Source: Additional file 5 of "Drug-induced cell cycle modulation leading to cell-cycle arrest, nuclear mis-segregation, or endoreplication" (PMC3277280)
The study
The authors make a two-colour fluorescent cell-cycle indicator, Fucci2, express it stably in cultured cell lines, and use population cytometry and time-lapse imaging to examine how anticancer drugs affect the cell cycle.

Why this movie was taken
It follows individual live NMuMG (normal mouse mammary gland epithelial) cells in 1 μM etoposide, a DNA topoisomerase II inhibitor; a separate movie shows untreated cells. mCherry-hCdt1(30/120), called red in the paper but magenta in these frames, marks G1 nuclei; mVenus-hGem(1/110), green here, marks S/G2/M nuclei; both are present at the G1/S transition. Dying cells lose the probes as their membranes become permeable. Fluorescence is overlaid on grey transmitted-light (DIC) images, 40x objective. Six panels (two columns, three rows) are probably different positions in the dish; this is not stated. Images every 22.5 min for about 50 h; the clock appears to read days:hours:minutes. Exact time of drug addition is not stated. No scale bar.

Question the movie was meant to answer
How do individual NMuMG cells progress through the cell cycle, and what happens to their nuclei, during exposure to 1 μM etoposide?

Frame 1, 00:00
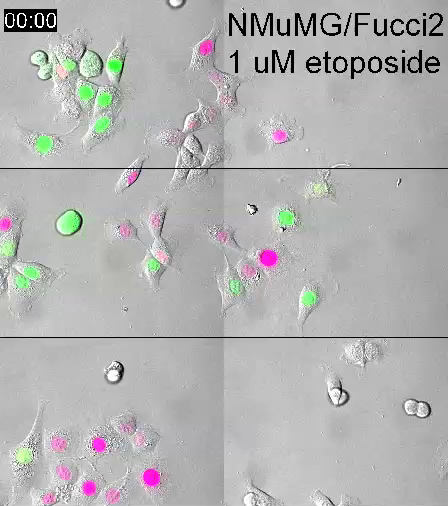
These NMuMG mammary epithelial cells carry two reporters that read out the ubiquitin ligases driving the cell cycle. SCF-Skp2 destroys mCherry-hCdt1(30/120) once S phase begins, so this probe builds up only in G1. APC/C destroys mVenus-hGem(1/110) from late mitosis through G1, so it marks S, G2 and M. Etoposide traps topoisomerase II on cut DNA, leaving double-strand breaks. The experiment asks whether damaged cells stop, divide or die, and what becomes of their nuclei.

At this point the population is unsynchronised and still looks largely normal. Spread, attached cells hold either Cdt1-positive G1 nuclei or geminin-positive S/G2 nuclei, and a few carry both probes, as expected at G1/S. Cdt1 brightness varies widely, probably because G1 cells differ in time since division. Some cells are evidently in or near mitosis: one rounded cell has geminin throughout its body, as expected after nuclear envelope breakdown, and a rounded doublet with faint geminin looks like a dividing pair. Paired rounded cells lacking both probes could be newborn daughters, with geminin already degraded and Cdt1 not yet accumulated, but non-expressing cells would look the same. A compact, refractile, probe-free body has two lobes, so it could be another newborn pair or a dead cell. No arrest can be judged from one frame.

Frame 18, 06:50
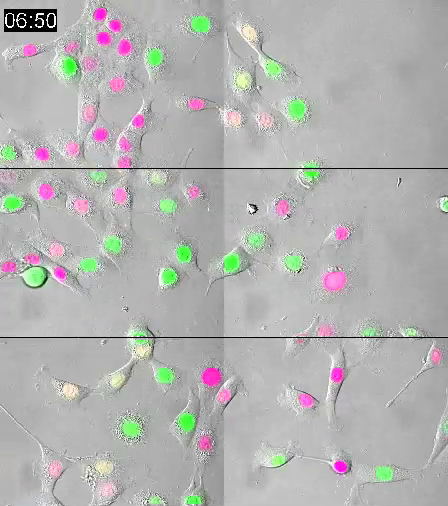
Etoposide has not yet visibly stopped the cycle: over these first hours cells still divide, and their daughters then enter S phase. The rounded cell with geminin throughout its body lost it within 45 min and pinched into two spreading, probe-free cells, consistent with APC/C activation and a normal-looking division. The paired, probe-free cells, including the compact two-lobed body, also flattened and gained nuclear Cdt1, so they were newborn G1 daughters. Such divisions raised the number of Cdt1-positive nuclei from about 20 to 50 by 03:00-04:30, while geminin-positive nuclei stayed near a dozen.

G1 nuclei then pass from Cdt1 alone, through both probes, to geminin alone over a few hours, as SCF-Skp2 takes over at S-phase onset. By now about 30-35 nuclei are geminin-positive. Any damage in these cells is evidently not enough to block G1/S. Topoisomerase IIα rises as cells move toward mitosis (PMC2033529), which could limit damage in G1.

Most geminin-positive cells have therefore entered S phase only recently, and it is too early to tell a checkpoint delay in S/G2 from normal progression. Widespread death is not evident.

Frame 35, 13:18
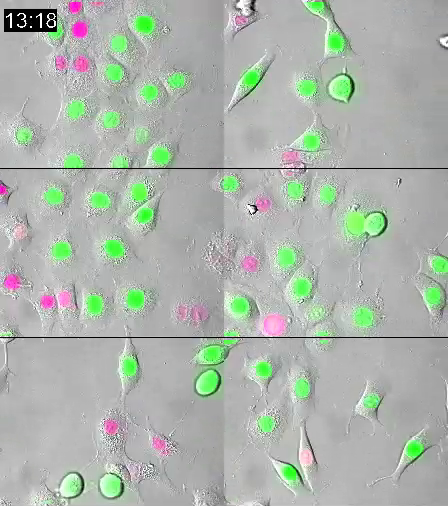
The population is shifting into S/G2: G1 entry into S phase continues while relatively few cells leave mitosis. Many Cdt1-positive nuclei, including one unusually large and perhaps already polyploid, passed through the double-positive state to geminin alone. Most nuclei are now geminin-positive, about 50 against fewer than 20 with Cdt1, and the typical nucleus has roughly doubled in area since the first hours. Both are expected if trapped topoisomerase II damages replicating DNA and ATM/ATR-Chk signalling delays mitosis. Normal progression of a partly synchronous culture could give the same probe pattern.

Any G2 block is leaky. Several cells have rounded with geminin throughout, indicating mitotic entry, while others have completed mitotic exit: they turned refractile and blebbed, lost geminin, then respread and regained faint nuclear Cdt1 within hours. That recovery argues against death for these blebbing cells. Some separated into two G1 cells, but in one central cell cytokinesis failed: it lost geminin at 12:09, pinched into two lobes by 12:32, then merged into a single spread body by 12:55. Another new Cdt1-positive pair of nuclei lies so close together that cytokinesis may have failed there too.

Migrating cells cross panel borders smoothly, so the panels are probably adjoining fields.

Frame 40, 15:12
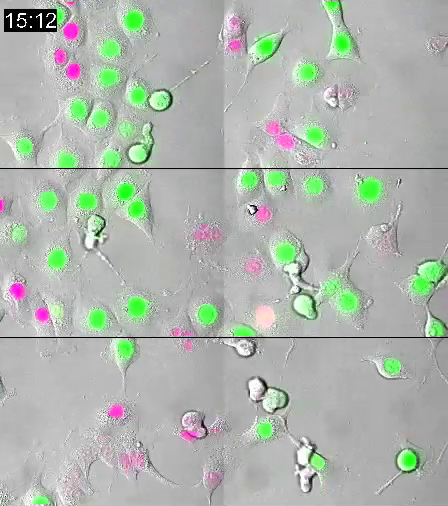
A wave of mitoses now passes through the geminin-positive cells, so the delay suspected earlier is giving way despite the drug. Several spread cells release geminin from the nucleus into the whole body, as at nuclear envelope breakdown, and round up. Rounded cells keep geminin for about an hour, then lose it within one or two 22.5-min intervals as the body blebs violently. So APC/C switches on promptly, which argues against long spindle-checkpoint arrest, although untreated cells usually show this rounded, geminin-positive stage in only one image.

Division itself looks faulty. The cell that rounded beside the very large nucleus lost geminin, blebbed and respread as what looks like one body with faint Cdt1. The central cell whose furrow reopened now shows a clustered, lobed Cdt1 signal inside one body, rather than two daughter nuclei in two cells. Chromatin left tangled or broken by trapped topoisomerase II probably bridges the cleavage plane, so nuclei mis-segregate and cytokinesis fails.

Other G1 cells still enter S phase, and a second giant Cdt1-positive nucleus is fading through the double-positive state, probably starting replication.

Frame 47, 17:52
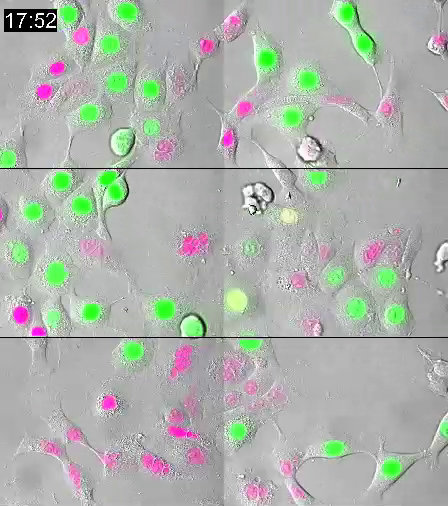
Cells are leaving mitosis into G1 with abnormal nuclei, so the main damage now shows at division rather than as arrest or death. The cell with the very large geminin-positive nucleus rounded up, held geminin for roughly an hour, then blebbed and lost it; it is now a single rounded body with faint Cdt1. Several neighbours followed the same course and have respread.

As Cdt1 accumulates, the lobed nucleus noted earlier has brightened into a tight cluster of lobes, and other G1 cells contain paired, elongated or fragmented-looking nuclei. This strengthens the case for failed segregation: nuclear envelopes probably re-formed around tangled or broken chromatin. Without a chromosome label, anaphase bridging cannot be separated from mitotic exit without segregation, although such brief mitoses make prolonged arrest followed by slippage less likely.

The giant double-positive nucleus continues to lose Cdt1 and gain geminin, and a smaller G1 nucleus follows. For the smaller one this fits S-phase entry. The giant one still holds much Cdt1 several hours after geminin began to rise, so it may be replicating again or may be an abnormal S/G2 cell that has not cleared Cdt1.

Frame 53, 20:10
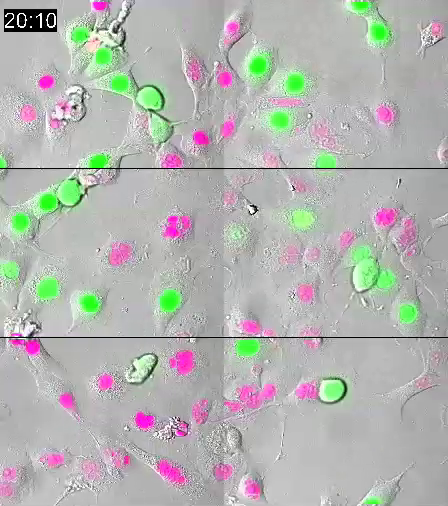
The mitotic wave continues and still ends mainly in return to G1 rather than arrest or death. Several cells release geminin throughout the body, round up, then lose it abruptly while blebbing, mostly within about 1-1.5 h. One cell that lost geminin early in this interval soon respread as an apparently single body with faint Cdt1, so this blebbing probably reflects vigorous cortical contraction during exit without clean cleavage. The cluster of bright Cdt1-positive lobes persists for hours, as expected if chromatin is enclosed in several connected or separate nuclei.

The giant double-positive cell entered mitosis: it rounded with both probes in its cytoplasm, then lost geminin, leaving Cdt1 in the blebbing body. It had probably retained or regained Cdt1 in G2, so double positivity does not always mean G1/S here. Cdt1-positive nuclei or fragments now lie near that site. The smaller double-positive cell, by contrast, keeps losing Cdt1, which fits S-phase progression.

A first death stands out in the crowded lower field. A spread cell with a single, compact Cdt1-positive nucleus and no geminin collapsed within one interval, at about 20:10, into a shrunken granular body with condensed Cdt1-positive lumps. It had not rounded for mitosis, so this is probably apoptosis from G1.

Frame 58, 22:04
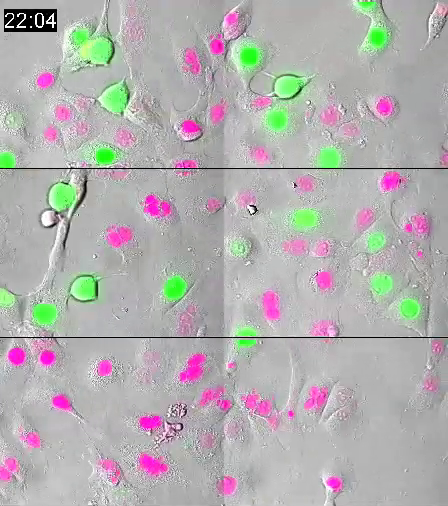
The mitotic wave is still being fed from the geminin-positive pool, and most blebbing cells survive exit. In a row of three touching cells, two go through mitosis about 20 min apart: each rounds with geminin throughout its body for about an hour, then loses it within one or two intervals. The third is now rounded, and other spread cells are releasing geminin, consistent with continuing checkpoint leakage or recovery.

Two cells elsewhere that lost geminin flattened again within about half an hour, before Cdt1 was evident. Their blebbing is therefore reversible contraction of the cortex. The Cdt1-positive cell that collapsed at about 20:10 behaves differently: it has stayed shrunken and granular for two hours and lost its distinct nuclear Cdt1, which supports death.

Lobed Cdt1-positive nuclei persist, now with small separate Cdt1 bodies that could be micronuclei or nuclear fragments, probably from missegregated chromatin. A faint G1 nucleus also exchanges Cdt1 for weak geminin, so S-phase entry continues.

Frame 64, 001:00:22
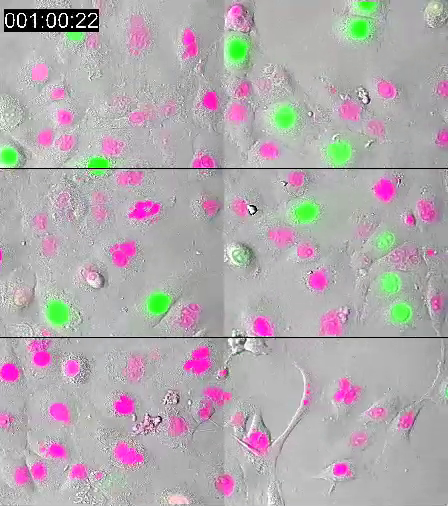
The wave is now converting much of the remaining rounded, geminin-positive pool into G1 cells, and these mitoses are brief, followed by faulty exit. At least five rounded cells lost geminin while blebbing, one only just now. Several respread within about an hour and regained faint nuclear Cdt1, confirming that APC/C switched on and that most cells survive. One remains compact and refractile with weak Cdt1; it may be a late respreader or dying. The shrunken, granular cell noted earlier still has not recovered, strengthening the case for death.

Lobed nuclei persist and many keep gaining Cdt1, with no clear rush into S phase, so a post-mitotic G1 delay, perhaps p53-p21 dependent, is plausible. One slender cell now shows several tiny Cdt1 bodies, possibly micronuclei from very unequal segregation.

A granular cell instead appears to skip mitosis. Its geminin declined over about two hours without rounding, the nucleus passed through a double-positive stage, and faint Cdt1 now dominates in what looks like the same intact nucleus. Leakage during death would not add a new nuclear signal, so APC/C-Cdh1 activation in G2 fits better.

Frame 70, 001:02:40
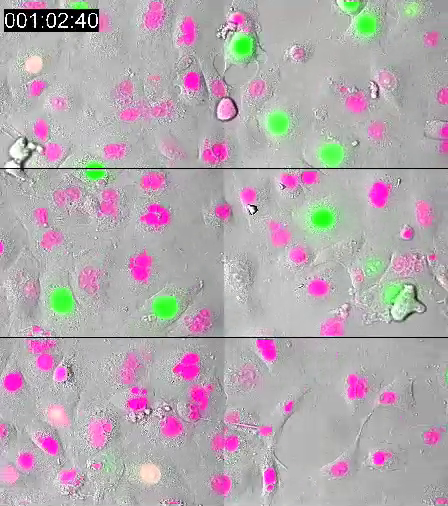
The late geminin-positive pool is still leaking into mitosis, while G1 nuclei that look smooth-edged start to re-enter S phase. Two cells, one of a touching pair, rounded with geminin throughout the body for about an hour, then collapsed into blebs as geminin dropped.

Most cells survive this exit: the compact, refractile cell respread with a mottled Cdt1-positive nucleus, so it was a late respreader. A cell blebbing at the start likewise flattened and regained faint Cdt1. A faintly Cdt1-positive body beside a spread geminin-positive cell instead broke into blebs at about 001:02:17 and may be dying.

A second granular cell lost geminin without mitotic rounding. Its body had partly contracted, but the nucleus stayed intact, with internal structure visible. Geminin held until about 001:01:08, dropped by about two thirds within one interval and was gone by the end as the cell flattened. Probe leakage or APC/C-Cdh1 activation in G2 remain possible until Cdt1 does or does not return.

At least two Cdt1-positive nuclei became double-positive, probably at G1/S, while the bright lobed ones stay Cdt1-only. One such nucleus now resolves into a main mass with small bodies beside it. One Cdt1-positive cell instead rounded quickly with Cdt1 throughout and no obvious geminin; abnormal mitotic entry or early death could explain it.

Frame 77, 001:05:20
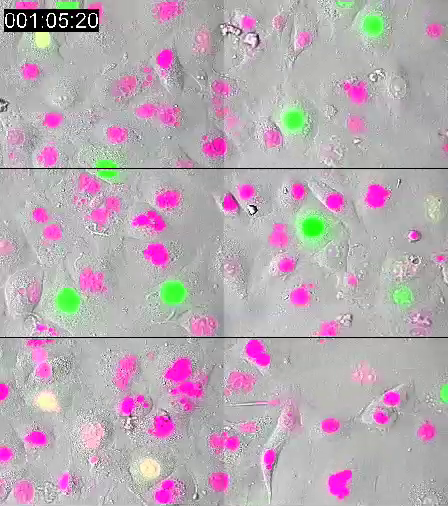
The late geminin-positive pool keeps emptying through mitosis while a minority of G1 cells start a new S phase. Two spread cells released geminin throughout the body, rounded for about an hour, then lost it while blebbing; both flattened again. Cells blebbing at the start also respread, one with a faint, mottled Cdt1 signal, so survival through faulty exit remains common.

The second granular cell, which lost geminin without rounding, settles the question left open: after about three hours with neither probe, Cdt1 rose in the same intact nucleus, clearly from about 001:04:34. It is alive, and the loss followed by gain fits APC/C-Cdh1 activation in G2 without mitosis, not probe leakage.

The rounded cell with Cdt1 throughout was not dying: it pinched into two lobes, then respread within an hour among several small Cdt1-positive bodies. That fits aberrant mitotic exit with unequal or fragmented segregation, although its mitotic entry is unexplained.

At least four G1 nuclei gain geminin relative to Cdt1, consistent with G1/S. One lobed nucleus also loses much of its Cdt1, without clear geminin yet, so a G1 delay in misshapen nuclei may not be absolute. Several large geminin-positive nuclei remain in spread cells, probably held in G2.

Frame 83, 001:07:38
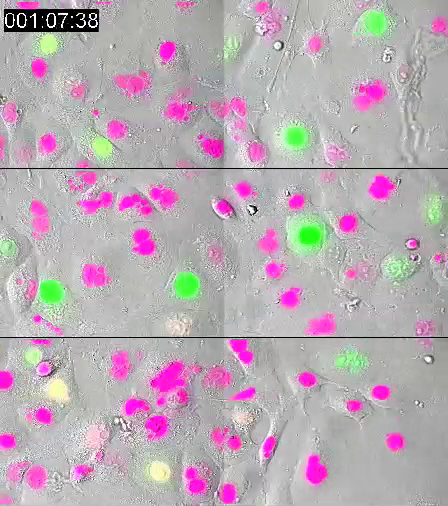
The mitotic wave has paused, and the main traffic is now G1 cells with abnormal nuclei entering a new S phase. The clearest case is an isolated cell with a fragmented-looking, multilobed nucleus: faint Cdt1 gave way to geminin in about 1-1.5 h, while the lobes stayed together. Other mottled nuclei shift the same way or become double-positive. So one faulty mitosis does not permanently bar replication, and failed division would let ploidy climb. The brightest Cdt1-positive lobed nuclei remain in G1, so any p53-p21 delay is evidently uneven.

One brightly geminin-positive cell instead dimmed steadily over about 1.5-2 h without rounding, and its intact nucleus now looks double-positive. Because the cell stays spread and Cdt1 seems to be rising, leakage during death is unlikely here; premature APC/C-Cdh1 activation in G2, skipping mitosis, fits better.

At least five large, bright geminin-positive nuclei persist in spread cells, with no clear mitotic entry, consistent with a sustained G2 hold.

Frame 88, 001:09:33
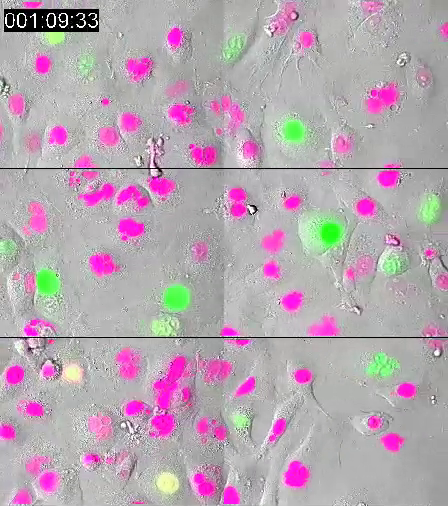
Some G2-arrested cells now leave the geminin-positive state without dividing. The spread cell suspected of skipping mitosis lost its remaining geminin within about 45 min, while Cdt1 persisted and then strengthened in one intact nucleus. That strongly supports APC/C-Cdh1 activation in G2 over probe leakage. In damaged RPE-1 cells the same collapse from G2 to a G1-like state needs p53 and p21 (PMC12316910), but neither is labelled here. A second large, bright geminin-positive nucleus faded over about 1.5 h in a cell that stayed flat; without clear Cdt1 yet, its fate is less certain.

Mitotic entry has not stopped completely: one cell spread geminin through its body, stayed round for roughly 45 min, then lost it while blebbing.

At least three faint G1 or double-positive nuclei become geminin-positive, consistent with S-phase entry, whereas most bright, lobed Cdt1-positive nuclei stay in G1. Four large, bright geminin-positive nuclei still hold, so G2 arrest ends at different times in different cells.

A compact, Cdt1-positive body without geminin appears within one interval at about 001:08:24, then blebs and has not respread for over an hour. It is probably a dying G1 cell, although it could have drifted in.

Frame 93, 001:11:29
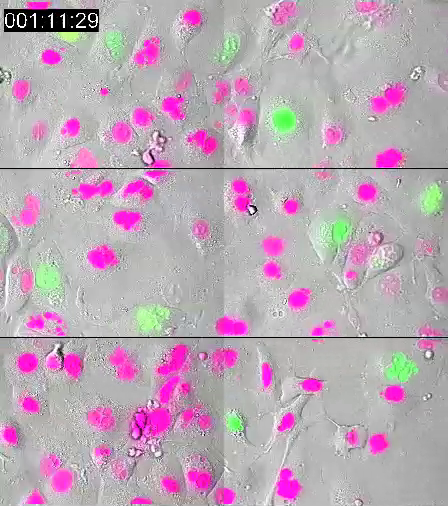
Leaving G2 without dividing is now a major route out of the geminin-positive state. One large, bright nucleus lost its geminin over about 1.5 h while its cell stayed flat, leaving a visible nuclear outline but no Cdt1 yet. Two more bright nuclei are dimming the same way, so most of the apparent G2 hold is breaking down. A double-positive nucleus became Cdt1-only in about 45 min without rounding, again favouring premature APC/C-Cdh1 activation, and showing that double positivity can mark G2 exit as well as G1/S.

A second double-positive cell did round, with both probes throughout its body, then respread within an interval or two around what looks like one Cdt1-positive nucleus, consistent with mitotic exit without division.

One Cdt1-positive cell shrank and blebbed within one interval and has not respread for 1.5 h. Lacking geminin beforehand, it is probably undergoing apoptosis from G1, with its membrane still retaining the probe.

Lobed geminin-positive nuclei persist, consistent with continued S/G2 after faulty mitosis.

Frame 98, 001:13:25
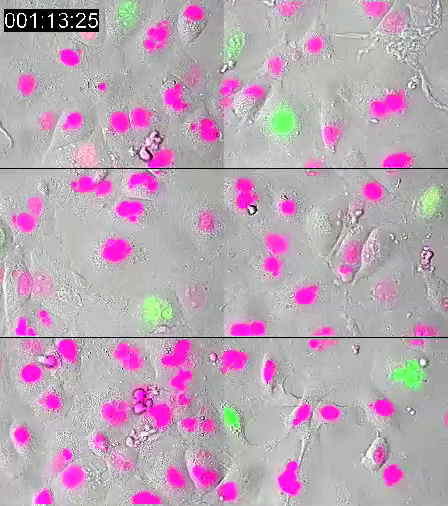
G2 exit without division completes in more single cells. The large nucleus that had lost geminin by the start of this interval gained faint Cdt1 within about 20 min and kept it, with its nucleoli visible throughout. A second large geminin-positive nucleus lost its probe within about 45 min while its cell stayed flat, and Cdt1 then rose in that same intact nucleus too. A third faded as quickly without Cdt1 so far, and the double-positive nucleus at the top edge became Cdt1-only without obvious rounding. Premature APC/C-Cdh1 activation explains this loss-then-gain better than leakage. These cells probably enter a G1-like state with replicated, undivided DNA, although DNA content is not measured.

Death from the Cdt1-positive state continues at low frequency: one faintly positive cell collapsed into refractile fragments within about an hour, and the bleb cluster beside a large nucleus has not respread, strengthening the case for apoptosis there.

Several geminin-positive nuclei remain, some lobed. One has become yellowish, perhaps gaining Cdt1 before G2 exit. No clear mitosis occurs.

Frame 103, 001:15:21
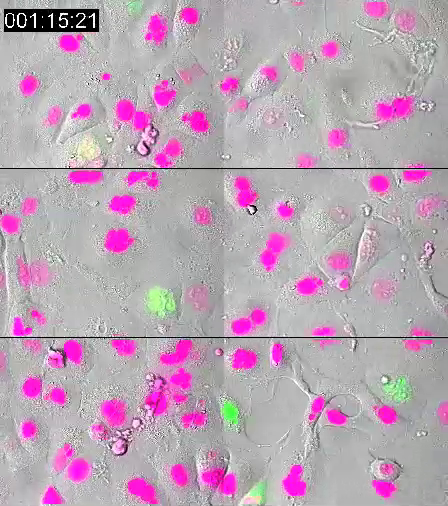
Skipping mitosis now accounts for most of the geminin loss seen here, including in misshapen nuclei. The large, bright geminin-positive nucleus in the upper field lost its probe over about 45-70 min while its cell stayed flat, and faint Cdt1 appeared in the same intact nucleus within the next interval. The yellowish nucleus I suspected of preparing G2 exit passed through a double-positive state to Cdt1 alone without rounding. A lobed nucleus nearby also lost geminin, and another multilobed one is dimming. So premature APC/C-Cdh1 activation probably also ends S/G2 after an earlier faulty mitosis.

This G1-like state does not bar replication in every cell: one large, pale Cdt1-positive nucleus gained geminin and became double-positive, probably at a new G1/S. If its DNA was already replicated, this would be endoreduplication.

Blebbing, Cdt1-positive bodies persist or newly appear in the crowded lower field, consistent with apoptosis. No clear mitosis occurs.

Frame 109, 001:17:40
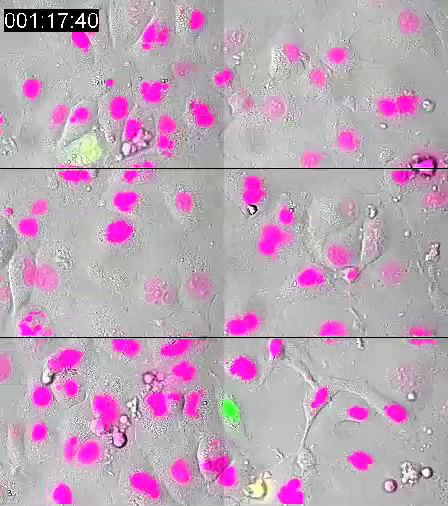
Mitotic skipping has nearly emptied the geminin-positive pool, and it also ends S/G2 in misshapen nuclei, as I suspected. The multilobed nucleus that was dimming lost geminin, passed through a brief double-positive state and became faintly Cdt1-positive within about 1.5 h, keeping its lobes while its cell stayed flat. A mottled nucleus in the lower field lost geminin within roughly one interval and now shows faint Cdt1. Cdt1 also rises in an earlier pale, intact nucleus with nucleoli, consistent with sustained APC/C-Cdh1 activity.

One bright geminin-positive nucleus still holds. The large double-positive one shifts further toward geminin, supporting renewed S phase. Another cell, spread, with geminin through its cytoplasm while Cdt1 still marked the nucleus, contracted within one interval at about 001:16:54 into a compact, knobbly double-positive mass. Because Cdt1 had stayed nuclear until then, ordinary mitotic entry is unlikely and early death fits better.

Death from the Cdt1-positive state continues: one cell rounded within an interval and has stayed contracted and blebbing for about 2 h, while another broke into granular debris and round bodies within about 45 min, probably by apoptosis.

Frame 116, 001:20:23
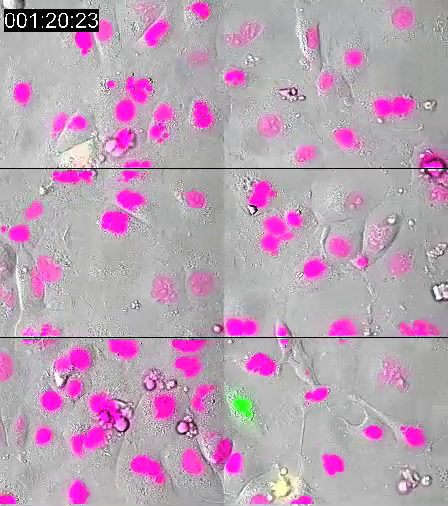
The surviving cells are settling into a Cdt1-positive, G1-like state, while a minority die from it. No clear mitosis occurs. Pale, intact or mottled nuclei keep or slowly gain Cdt1, consistent with sustained APC/C-Cdh1 activity. Slender Cdt1-positive cells keep moving and pulling out thin processes, so cycle exit has not stopped motility.

One faintly Cdt1-positive cell collapsed into blebs within about one interval and is now refractile fragments; another Cdt1-positive cell in the crowded lower field became round bodies within about an hour. Neither respread, which supports apoptosis.

The large double-positive cell reverses direction. Geminin peaked at about 001:18:00 and then fell relative to Cdt1 over about 2 h, without rounding, as expected if APC/C restarts in a cell that had begun S phase. In the latest image both probes are pale and spread through the body, which suggests a leaky nucleus or membrane instead.

The compact double-positive mass has persisted for about 3.5 h without resetting, making ordinary mitotic exit unlikely. One bright geminin-positive nucleus still holds.

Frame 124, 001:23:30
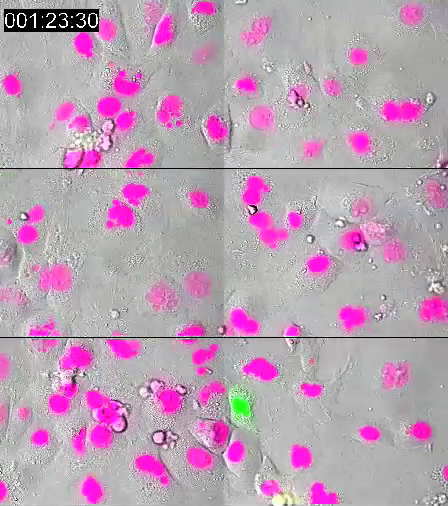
The G1-like state is holding while single cells keep dying. No mitosis or convincing new S-phase entry occurs, and Cdt1 stays high or persists in mottled nuclei, as expected with sustained APC/C-Cdh1 activity. The one bright geminin-positive nucleus also holds, so its G2 or S arrest is unusually durable.

The pale, double-positive cell whose signal had spread through its body collapsed into granular debris within one interval. That final spread was therefore probably nuclear or membrane leakage before death; the slower fall in geminin before it could still have been APC/C activity. A small Cdt1-positive cell also contracted into a dark, compact body within about 45 min, probably dying from G1.

Corpse fragments now lie against or over intact Cdt1-positive cells in several places. Mammary epithelial cells can engulf dead neighbours, but uptake is not resolved here.

One lobed nucleus shows more distinct small bodies without an intervening mitosis, so late remodelling or rotation is likelier than new missegregation. Slender cells still move, and some retract their processes and flatten.

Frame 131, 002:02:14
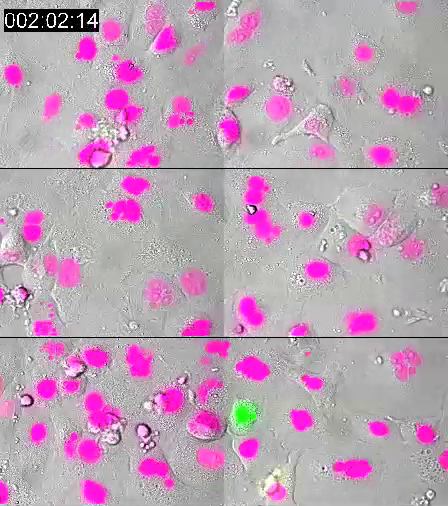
The population ends in a durable, Cdt1-positive, G1-like state: over these 2.7 h no cell rounds for mitosis and no Cdt1-positive nucleus convincingly gains geminin, consistent with sustained APC/C-Cdh1 activity and low SCF-Skp2 activity. The single bright geminin-positive cell becomes more compact, but its nucleus, which has a side lobe, enlarges slightly and its total geminin signal rises by roughly a fifth. It is therefore the one clear S/G2 holdout, and its APC/C evidently stays off.

Lobed and fragmented nuclei still shift shape and move without division, which supports remodelling or rotation over new missegregation.

Death appears slow now. A blebbing, Cdt1-containing body appears at the left edge, either newly dying or carried in, and one cell in the crowded lower field contracts to an oval with a sharp rim; its fate is open.

Corpse contacts differ: a faintly Cdt1-positive cell has spread into a triangular shape away from a corpse, so that contact was not uptake. Elsewhere debris stays on Cdt1-positive cells as they shift, so adhesion or engulfment remains possible.

